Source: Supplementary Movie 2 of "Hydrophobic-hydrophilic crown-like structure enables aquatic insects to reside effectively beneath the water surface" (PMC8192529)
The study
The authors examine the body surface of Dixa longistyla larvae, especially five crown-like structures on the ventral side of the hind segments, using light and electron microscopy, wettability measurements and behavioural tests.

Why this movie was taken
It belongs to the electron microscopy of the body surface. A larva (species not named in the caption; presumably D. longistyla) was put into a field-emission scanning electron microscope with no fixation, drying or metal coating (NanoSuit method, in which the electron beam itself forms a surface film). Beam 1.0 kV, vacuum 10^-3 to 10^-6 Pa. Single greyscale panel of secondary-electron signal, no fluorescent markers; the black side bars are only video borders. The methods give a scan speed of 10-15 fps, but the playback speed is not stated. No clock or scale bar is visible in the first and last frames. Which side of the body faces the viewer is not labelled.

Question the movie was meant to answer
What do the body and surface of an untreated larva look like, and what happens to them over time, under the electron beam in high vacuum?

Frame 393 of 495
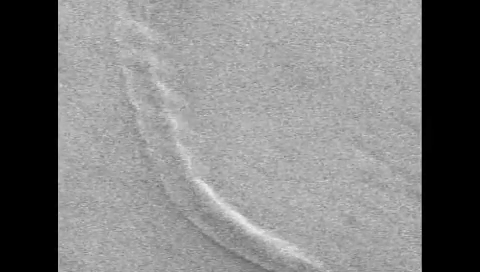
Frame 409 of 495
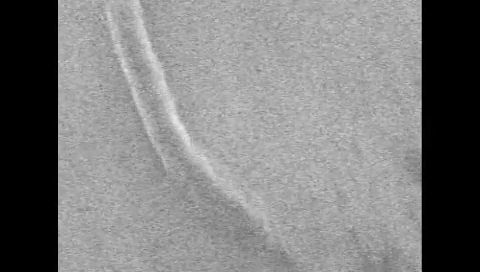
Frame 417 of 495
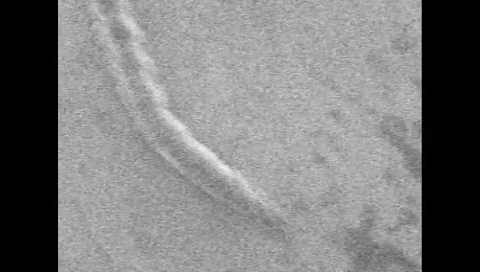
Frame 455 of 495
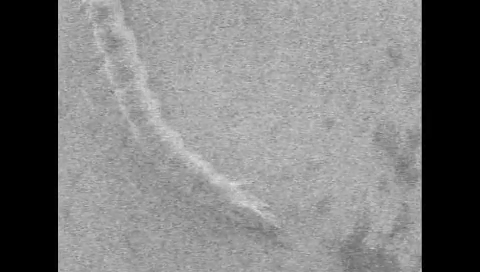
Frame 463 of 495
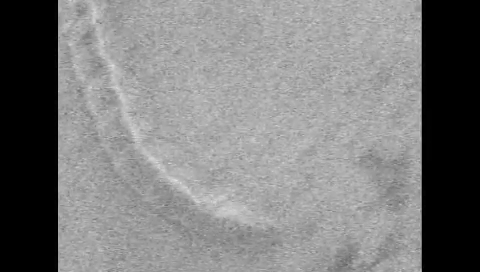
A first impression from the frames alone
Motion is confined to the tail end and always goes toward the inside of the bend. Seen in frames: in the last 100 frames the tail end turns inward and straightens several times. It is inward near 396, near 438, at 463-466, and again between 480 and 495. The visible segments nearer the prolegs keep their line. Nearby support marks stay fixed during the swings within 424-439 and 480-495. No swing toward the outer side is seen. Established knowledge: contraction on one side of a fluid-filled larva bends it toward that side. Inference: this could be a patterned one-sided motor rhythm, such as an escape, low-oxygen or beam-evoked response. It could also be ordinary flexing that shows only at the tail because the rest is stuck to the support or has already stopped moving. The restriction to one region and one side is the unexplained part.

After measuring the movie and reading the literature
Midge larva flexes its tail inside electron microscope
One living midge larva in an electron microscope bent its hind end inward three times and each time the rest of the visible body also shifted, mainly as the tail straightened, so this looks like ordinary live flexing and not movement of the tail alone.

What cannot be tested comes first: there is one animal, no killed control and no beam-off record, and the front of the body is out of view. Cause and trigger are therefore inferred.

The larva does bend its hind end inward in the last part of this movie: three of three measurable bends. Against a resting bend of about 20 degrees in the motionless frames 4-64, the angle reaches 30.7, at least 32, and 29.8 degrees, and returns each time to 18-20. The rise of the second bend and the swing near frame 396 fall in blurred or panning frames, so no rhythm can be tested.

Is motion confined to the tail? Partly, and only on the inward stroke. I measured the trunk across its own axis against support marks. As the tail straightens, the trunk moves 5.4, 2.5 and 4.2 pixels, three of three return strokes, though the middle value is weak because marks disagree by about 2 pixels there. As the tail bends in, the trunk moves only 2.3 and 0.9 pixels in the two rises I could measure. The finding is close to right for those strokes, and this counts against a simple whole-body flexion. The trunk also ends at a different place after the third bend than before it, so it slips on the support. Marks on both sides stay within about 1 pixel in steady stretches, which argues against image distortion. Earlier in the movie the same body lies still.

The swings are one-sided in all three bends: outward overshoot is 1-3 degrees. The animal starts curved, so bending and relaxing gives this without a special program. Part of the angle may be the tail lifting toward the viewer. In water, larvae form U shapes and loops, and in Movie 9 the hind body reverses its curve.

The source caption calls this movie movements of the living larva; the text passages I read use it only for the method. Figures 1, 2, 3, 7 and 8 and Supplementary Figure 1 show no moving larva under the beam. Two review pages read as images do not discuss it. NanoSuit-covered animals moving actively are already reported (PMC9095807), and ticks reacted during image capture (PMC3303806), so a beam-evoked response remains possible.

Verdict: real movement, ordinary flexing most likely (about 80%). 'Confined to the tail' fails for the return strokes and is only approximately true for the inward ones. What is new is the measured form of three bends in one larva.

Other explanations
1) Front body held or inactive, tail alone active: contradicted for the visible trunk in 3 of 3 return strokes, but close to true in 2 of 2 measured rises (0.9 and 2.3 px), and possible for the unseen head and thorax. About 25% as a partial cause: stick-slip contact could hold the trunk while the tail bends.
2) Charging, beam shift or scan distortion: marks on both sides agree to about 1 px in the steady stretches. About 2%.
3) Stage pan or refocus: affects f386-417 and f454-466, but bends 1 and 3 lie in steady stretches. About 2% for the whole effect.
4) Beam-evoked or low-oxygen response: untested, no beam-off record; precedent in ticks (PMC3303806). About 15%; compatible with the leading reading.
5) Patterned one-sided motor rhythm: 3 events, unreliable intervals. About 5%.
6) Tail lifting toward the viewer seen in projection: tail blurs and darkens during bends. About 30% as a contribution to the angle.
Rivals 1, 4 and 6 overlap with the leading reading, so the figures need not sum to 100.

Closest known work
Nearest, opened: PMC8192529, the source: same movie, captioned as movements of the living larva; the bends themselves are not described in the passages read. 
PMC9095807 (opened): NanoSuit-formed specimens 'actively moved around for 60 min' in FE-SEM, citing Takaku 2013; same kind of movement; no bend analysis in the passages read. 
PMC3303806 (opened): live ticks moved legs in the SEM and appeared to react during image capture; different animal, no NanoSuit. 
PMC3827240 (opened): film-coated mosquito larvae kept alive in FE-SEM; no movement analysis in the passages read. 
PMC5383832, PMC7471950: search hits only. 
What is left as new: only the measured form of 3 bends in one larva.

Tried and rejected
Rejected: scan distortion (marks steady); stage or focus effect for bends 1 and 3; strictly tail-only motion (trunk shifts in 3 of 3 return strokes). Not rejected: nearly tail-only inward strokes. Not testable: rhythm, cause, beam trigger. Inherent one-sidedness: Movie 9 shows the curve reversing in water, by eye, one movie. Template tracking of the tail tip fails during bends (jumps of 9-13 px) and was not used. My first report said the trunk shifts 5-8 px with the bend; the sub-pixel, mark-corrected test lowered this and showed the rise/return difference.

